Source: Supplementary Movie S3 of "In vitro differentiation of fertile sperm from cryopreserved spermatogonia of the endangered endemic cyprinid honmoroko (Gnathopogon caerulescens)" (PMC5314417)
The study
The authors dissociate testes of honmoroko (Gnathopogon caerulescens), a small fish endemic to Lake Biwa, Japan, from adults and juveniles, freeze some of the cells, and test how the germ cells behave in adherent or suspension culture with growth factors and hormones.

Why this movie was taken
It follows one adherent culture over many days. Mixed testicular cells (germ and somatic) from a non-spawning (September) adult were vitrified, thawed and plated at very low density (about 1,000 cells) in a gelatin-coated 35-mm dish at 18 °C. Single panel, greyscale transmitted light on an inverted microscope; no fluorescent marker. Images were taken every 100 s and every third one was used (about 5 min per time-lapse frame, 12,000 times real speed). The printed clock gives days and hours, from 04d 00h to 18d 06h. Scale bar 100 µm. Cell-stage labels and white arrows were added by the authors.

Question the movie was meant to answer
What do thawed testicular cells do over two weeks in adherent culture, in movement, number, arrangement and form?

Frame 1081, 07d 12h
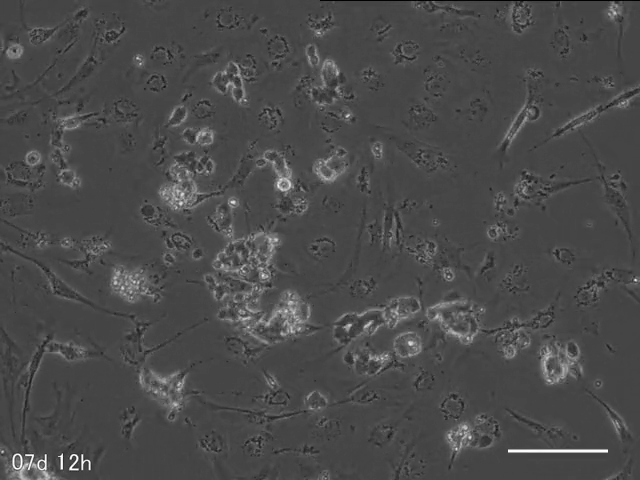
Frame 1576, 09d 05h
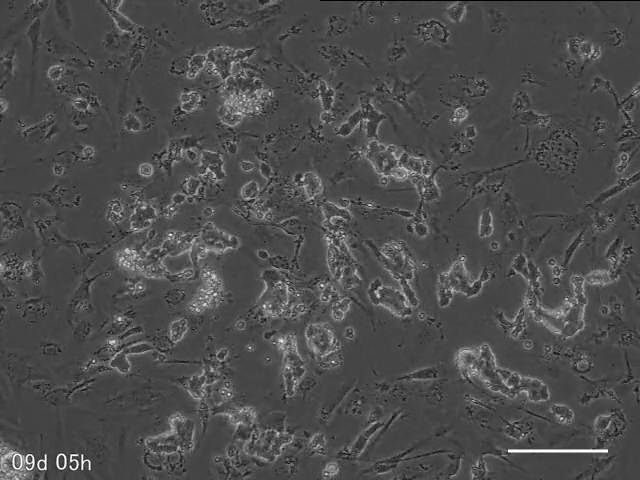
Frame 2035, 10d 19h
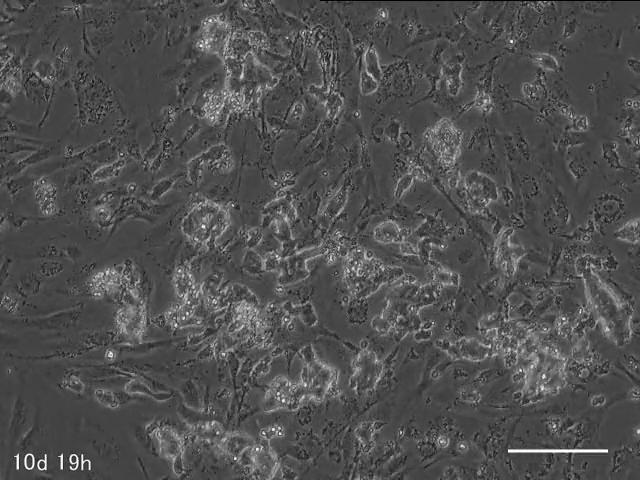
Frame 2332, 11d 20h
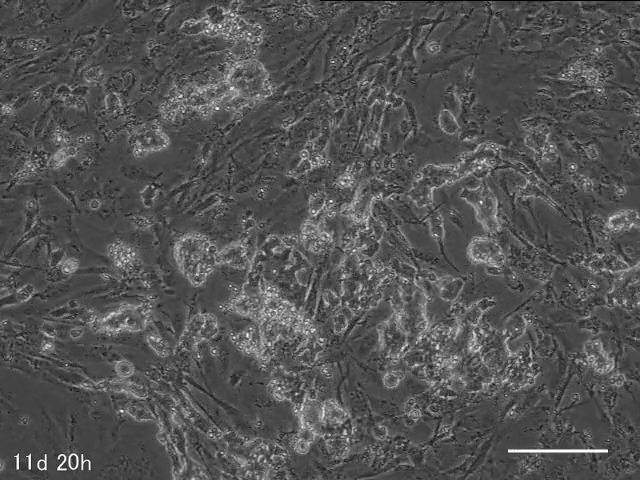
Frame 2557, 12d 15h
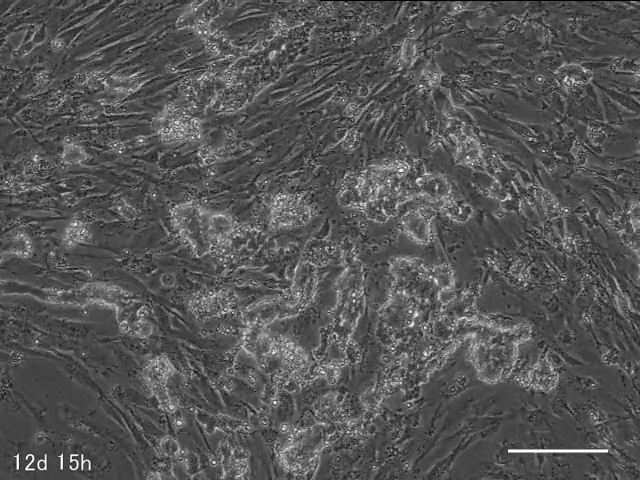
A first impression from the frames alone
Smooth-rimmed cords form first and become granular later, raising an epithelial (Sertoli-like) origin for the aggregates. Seen: on days 8-9 compact cells form bent strands and sausage-shaped cords about 100 um long with smooth bright outlines and few refractile bodies (08d 00h, 08d 10h, 09d 05h). By 10d 13h to 10d 19h the right-hand groups are a thick mass full of refractile bodies. Established: dissociated Sertoli cells of other vertebrates can reaggregate into cord-like structures. Inference: the structures later outlined as spermatocytes may have a scaffold of cohesive Sertoli-like cells, with germ cells inside them or debris taken up. That would explain why the 'spermatocyte' masses contract and spread like epithelial tissue, which spermatocytes alone would not be expected to do.

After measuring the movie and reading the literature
Cord-shaped clumps are most likely germ-cell colonies
In one field of one fish testis culture, smooth shape-shifting cords appear days earlier than first noted, and the one cord that could be traced back came from a clump the authors had marked as sperm precursor cells, so germ-cell colonies explain the cords better than a Sertoli-cell scaffold, although no cell in this field was stained.

The reader saw smooth cords on days 8-9, a granular mass by day 10, and proposed a Sertoli-like scaffold beneath the 'spermatocyte' aggregates. First, what is missing: no germ-cell or Sertoli stain exists for this field, and no germ-cell-free culture, so cell identity is inferred. All counts come from one field of one culture; none of the two other movies opened covers this stage.

The cords are real. Three of three measured on days 8-9 are about 110-130 um long at most. But a similar cord is already there at about 04d 22h, and cords branch, snap, round up and stretch again between frames 40 minutes apart. The one group followed goes smooth, bunched, smooth, bunched within about eight hours; a 4.74 h whole-field sharpness cycle may exaggerate this.

Granularity rises, mostly because there is more material. From frame 1081 to 1977 textured area on the right grows 2.5-fold and bright spots 4-fold. Spots per area had mostly risen by frame 1465, while cords were present. The followed group ends at 5.73 spots per 1000 px, from 3.67-5.14 earlier; plain cords score about 4.9, refractile clusters 6.4-9.1. That is a modest rise in the reader's favour. Loose refractile bodies beside the group suggest merging; uptake is untested.

What are the cords? One of one clump followed from the authors' 'Spermatogonia' arrows (2 of about 15 arrows) became the day-5 cord. By eye, ribbon-like day-14 colonies in juvenile adherent culture are Vasa-positive almost throughout, and the separated germ-cell fraction from adult cultures is 75% germ-gated plus 12% haploid. Against this, the large day-7 cluster in Supp. Fig. S2 holds many Vasa-negative nuclei, suspension aggregates have somatic cells inside, and the day-8 cords could not be traced cell by cell. Sox9-positive cells are scattered and single, but were shown only in suspension.

I therefore put mostly spermatogonial colonies at about 70%, mixed clumps shaped by a somatic minority at 20%, and a true Sertoli scaffold at 10%. What pulls the cords is untested.

The source paper already states that spermatogonia migrate, divide and differentiate in this movie, and clumping before spermatogenesis is known in fish culture. What is left is descriptive: in this field, clumps that are probably premeiotic colonies reshape within hours. Figs 1, 3, 5 and 6 and Supp. Figs S1 and S4-S6 were not viewed. Live germ-cell and Sertoli labels in one dish would decide.

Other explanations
1. Mixed clumps in which a minority of Sertoli or other somatic cells pull and shape the cords, about 20%. For: Sox9-positive cells stay next to germ-cell cysts; Vasa-negative nuclei in the day-7 cluster; elongated cells touch cord ends. Against: nothing decisive.
2. Sertoli-like epithelial scaffold with germ cells inside (reader's idea), about 10%. For: cords are cohesive and smooth-edged; somatic cells occupy the inside of suspension aggregates; mouse Sertoli cells form cord-like structures. Against: ribbon-like adherent colonies look Vasa-positive throughout; Sox9-positive cells are few and single in suspension aggregates; the one traced cord began as an arrowed clump. Caveats: Sox9 may miss Sertoli cells, and adherent cultures were not stained for it. Rapid reshaping does not by itself exclude epithelial cells.
3. Granularity from sticking or uptake of debris: likely contributor, untested as a cause. For: free bodies beside the mass at 1833-1929. Against: contact is not uptake.
4. Granularity as focus or contrast: partly. For: the 4.74 h sharpness cycle and thickening. Against: outline changes and growth exceed it.
5. Bunching at 1625-1641 and 1697 as synchronous division of a cyst: unresolved. Against: two episodes in one group about 5 h apart, both near sharpness peaks.

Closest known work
Nearest opened: PMC5314417 (source): same cultures, Vasa-positive colonies of similar outline, sparse Sox9 cells, and spermatogonial migration stated for this movie; the cord stage is not described in what I read. PMC7226347 (review of fish spermatogonial culture, opened at matching passages): fish germ cells in co-culture attach to somatic cells, form clumps, expand and start spermatogenesis; no cord time-lapse in those passages. PMC5708723 (neonatal mouse re-aggregates, opened at matching passages): Sertoli cords in 3-D collagen; Sertoli plus germ cells depleted of interstitial and peritubular cells failed to form cords; differs in species, matrix and lasting organisation. Seen only as search results, not opened: PMC8112867 (mouse spermatogonial pseudopods), PMC7296041 (trout spermatogonia on Sertoli-derived feeder). Left as new: only the description of cord-shaped clumps that reshape within hours from about day 5.

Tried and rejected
1. Raw spot count on the right as a measure of granularity: rejected alone because textured area grows with it; normalised instead. The metric is weak: controls 9.08 and 6.39 against cords and cord phases at 3.87-5.14. The left half, not selected for cords, also changes little per area (3.15 to 3.80 from frame 1081 to 1977). 2. A 4.74 h rhythm of the cells: rejected as a whole-field sharpness cycle; cause not established (background r 0.38; no codec interval from 2 to 39 frames matched). 3. Synchronous mitosis: not resolvable at 40 min and 1 um per pixel. 4. Tracing each day-8 cord back cell by cell: failed in crowding, so lineage rests on one clump. 5. Five literature searches, four on germ-cell culture and one on Sertoli cords, found no direct match; open-access titles and abstracts only.

